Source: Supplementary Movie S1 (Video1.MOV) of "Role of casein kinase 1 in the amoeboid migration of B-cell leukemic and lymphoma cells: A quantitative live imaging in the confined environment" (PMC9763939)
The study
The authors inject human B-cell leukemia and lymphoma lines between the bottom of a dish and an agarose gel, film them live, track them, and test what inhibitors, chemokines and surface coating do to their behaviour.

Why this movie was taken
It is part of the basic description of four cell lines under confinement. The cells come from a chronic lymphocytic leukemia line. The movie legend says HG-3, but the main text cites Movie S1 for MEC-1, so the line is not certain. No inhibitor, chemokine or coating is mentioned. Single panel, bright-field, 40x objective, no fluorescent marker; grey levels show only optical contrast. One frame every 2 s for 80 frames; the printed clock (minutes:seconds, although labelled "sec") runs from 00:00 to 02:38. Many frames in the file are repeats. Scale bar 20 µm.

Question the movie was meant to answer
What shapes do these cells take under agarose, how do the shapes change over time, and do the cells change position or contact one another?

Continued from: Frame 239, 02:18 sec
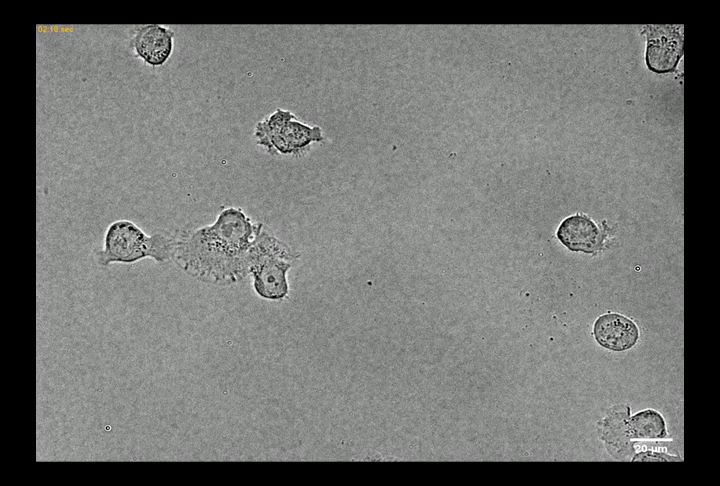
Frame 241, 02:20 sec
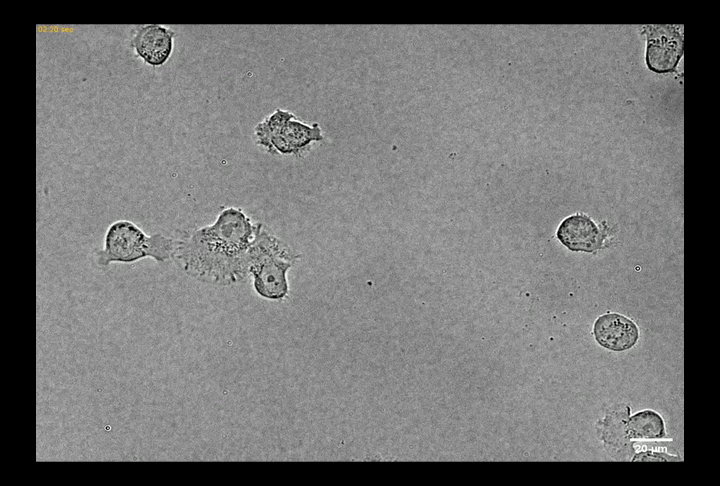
No cell changes polarity in these 2 s, so the system is mainly remodelling its thin margins. The right-hand cell shows this best: its smooth rear and nucleus-bearing body hold exactly, while the tuft of spikes at its front looks slightly denser near the body without reaching further out. Actin bundles there are probably turning over or folding back as ruffles, with no net protrusion. A front that stays busy while the rear is fixed fits this cell's repeated failure to turn protrusion into transport.

The necked cell's lobe and the central cell's lamella remain very close, but the central cell's facing rim is fainter and harder to trace, so contact is still unconfirmed and 2 s is too short to tell whether either is withdrawing. The small fan at the opposite corner of the necked cell persists, so its two fronts still compete. The reversed cell near the scale bar keeps its new axis, its body moving on by perhaps 0.5 µm, and the abutting pair and the inactive oval cell keep their forms.

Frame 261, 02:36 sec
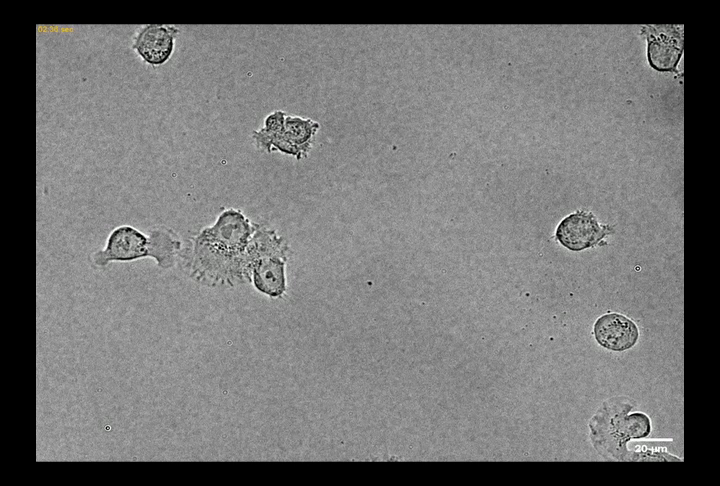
The reversed cell near the scale bar now completes its turnaround: the nucleus-bearing body, which had lagged, follows by about 5-6 µm while the front sheet gains 3-4 µm and wraps partly round it. The trailing edge draws in by 6-7 µm and the body becomes smaller and rounder, so rear contraction is probably driving cytoplasm into the sheet. At about 20 µm/min, this is the fastest body transport seen here.

The necked cell's larger lobe broadens into a thin fan and gains about 4 µm, while the fan at its opposite corner changes little. Its body finally responds: the rounded cortex draws in by about 2.5 µm and the nucleus shifts 1.5 µm toward the larger lobe. The central cell gives ground there. Its facing margin withdraws by about 5 µm, more beside its body, where a smooth, rear-like edge forms. In colliding fly hemocytes contact makes both partners retract [PMC4398973]; here only one does, so a contact response and spontaneous narrowing of the central cell's front are both possible. Thin edges still meet or nearly meet.

The lower neighbour's nucleus and rear advance 1.5-2 µm as its free spikes withdraw. In the abutting pair, the end protrusion retracts and the cleft reopens. The right-hand cell's tuft narrows; the oval cell remains inactive.

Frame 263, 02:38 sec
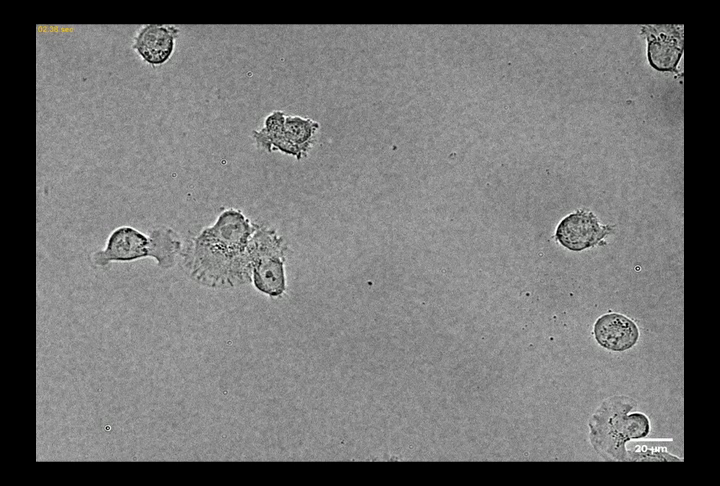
Nothing changes clearly in these last 2 s, as expected from an interval in which even the fastest cell moves less than 1 µm. The central cell's free rim is a continuous thin arc with dark radial ridges mostly enclosed in it, so the sheet probably spans persistent actin bundles; small differences in how sharply the edge shows are no evidence of new growth. Its margin facing the necked cell stays drawn back.

The reversed cell near the scale bar keeps its broad sheet and rounded body, its rear still creeping in by about 0.5 µm. The necked cell keeps both fans, a large one toward the central cell and a small one at the opposite corner of its body, with the body flattened between them. Its nucleus has only just begun to shift toward the larger fan, so its polarity remains unresolved as the movie ends. Its lobe still meets or nearly meets the central cell. The lower neighbour, the abutting pair, the right-hand cell and the inactive oval cell hold their forms. Across the movie, then, fronts remodel within seconds, whereas body transport is intermittent and differs between cells.

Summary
Confined leukemic HG-3 B cells, with no treatment mentioned, remodel thin fronts within seconds but move their bodies intermittently. Actin probably builds these sheets and spikes while myosin contracts the rear; neither is labelled. By 00:10 two polarised cells crawl lamella-first at roughly 8-10 µm/min. The central cell withdraws one of two opposing sheets by 00:48; its remaining rim advances about 6 µm/min while its nucleus creeps about 5 µm overall. Its lower neighbour meets or nearly meets it by 00:48, slows to about 3-4 µm/min, then speeds up, travelling roughly 13 µm in total. The necked cell loses its original front from about 01:30 and builds two new fans, a large one on its flank and a smaller one at the opposite corner of its body; its nucleus moves only after 02:20. From about 01:56 the central cell's margin facing the large fan withdraws by some 8-10 µm. The cell near the scale bar stops by about 01:10 and reverses: its former rear protrudes from about 01:30, and its body follows from about 01:56. The right-hand cell repeatedly extends its front with little transport, and the abutting pair stays together while turning by roughly 60°. The oval cell keeps its outline, although granules inside it rearrange.

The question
The movie answers partly. Shapes are clear: an inactive oval, broad crescents, a necked cell, two-fronted cells and compact bodies with spiky fringes (00:00, 00:48, 02:38). The shapes interconvert by front extension, retraction and repolarisation, best seen in the necked cell and the reversing cell (01:30 to 02:38). Position changes differ: the lower neighbour and the reversing cell travel, two cells at the upper edge of the field creep by roughly 4-6 µm, and the oval cell and the abutting pair show almost no net movement. The central cell and its neighbour evidently touch or overlap (01:20 onward), but bright-field cannot separate these; the necked cell's contact at 02:38 is uncertain. Few cells and under three minutes prevent population conclusions.

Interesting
First, new fronts form before the body moves, and the necked cell ends with two. Membrane tension can suppress secondary fronts in neutrophils [PMC4900667], so weak competition of that kind might let both persist. I am confident of the order, not the mechanism; imaging F-actin and myosin during local Rac activation would test it.

Second, two encounters end differently. The lower neighbour does not collapse on meeting the central cell, but slows and turns by about 50° toward the flank where the central cell had withdrawn its second sheet. Where the necked cell approaches, the central cell retracts while the necked cell keeps coming. Contact may steer or repel, depending on which edges meet. The turn and the retraction are clear, but causation is uncertain in single encounters. Membrane labels in differently tagged cells, compared between touching and isolated cells, would test this.

Third, fronts switch between spikes and smooth veils within about ten seconds (right-hand cell, 00:36 to 00:58 and 01:38 to 01:50). Branched actin may fill between bundles, although confined neutrophils lacking it can still protrude by blebs [PMC6805013]. Switching is likely real, although faint edges vary in visibility; TIRF imaging with Arp2/3 or formin inhibition would test the actin explanation.

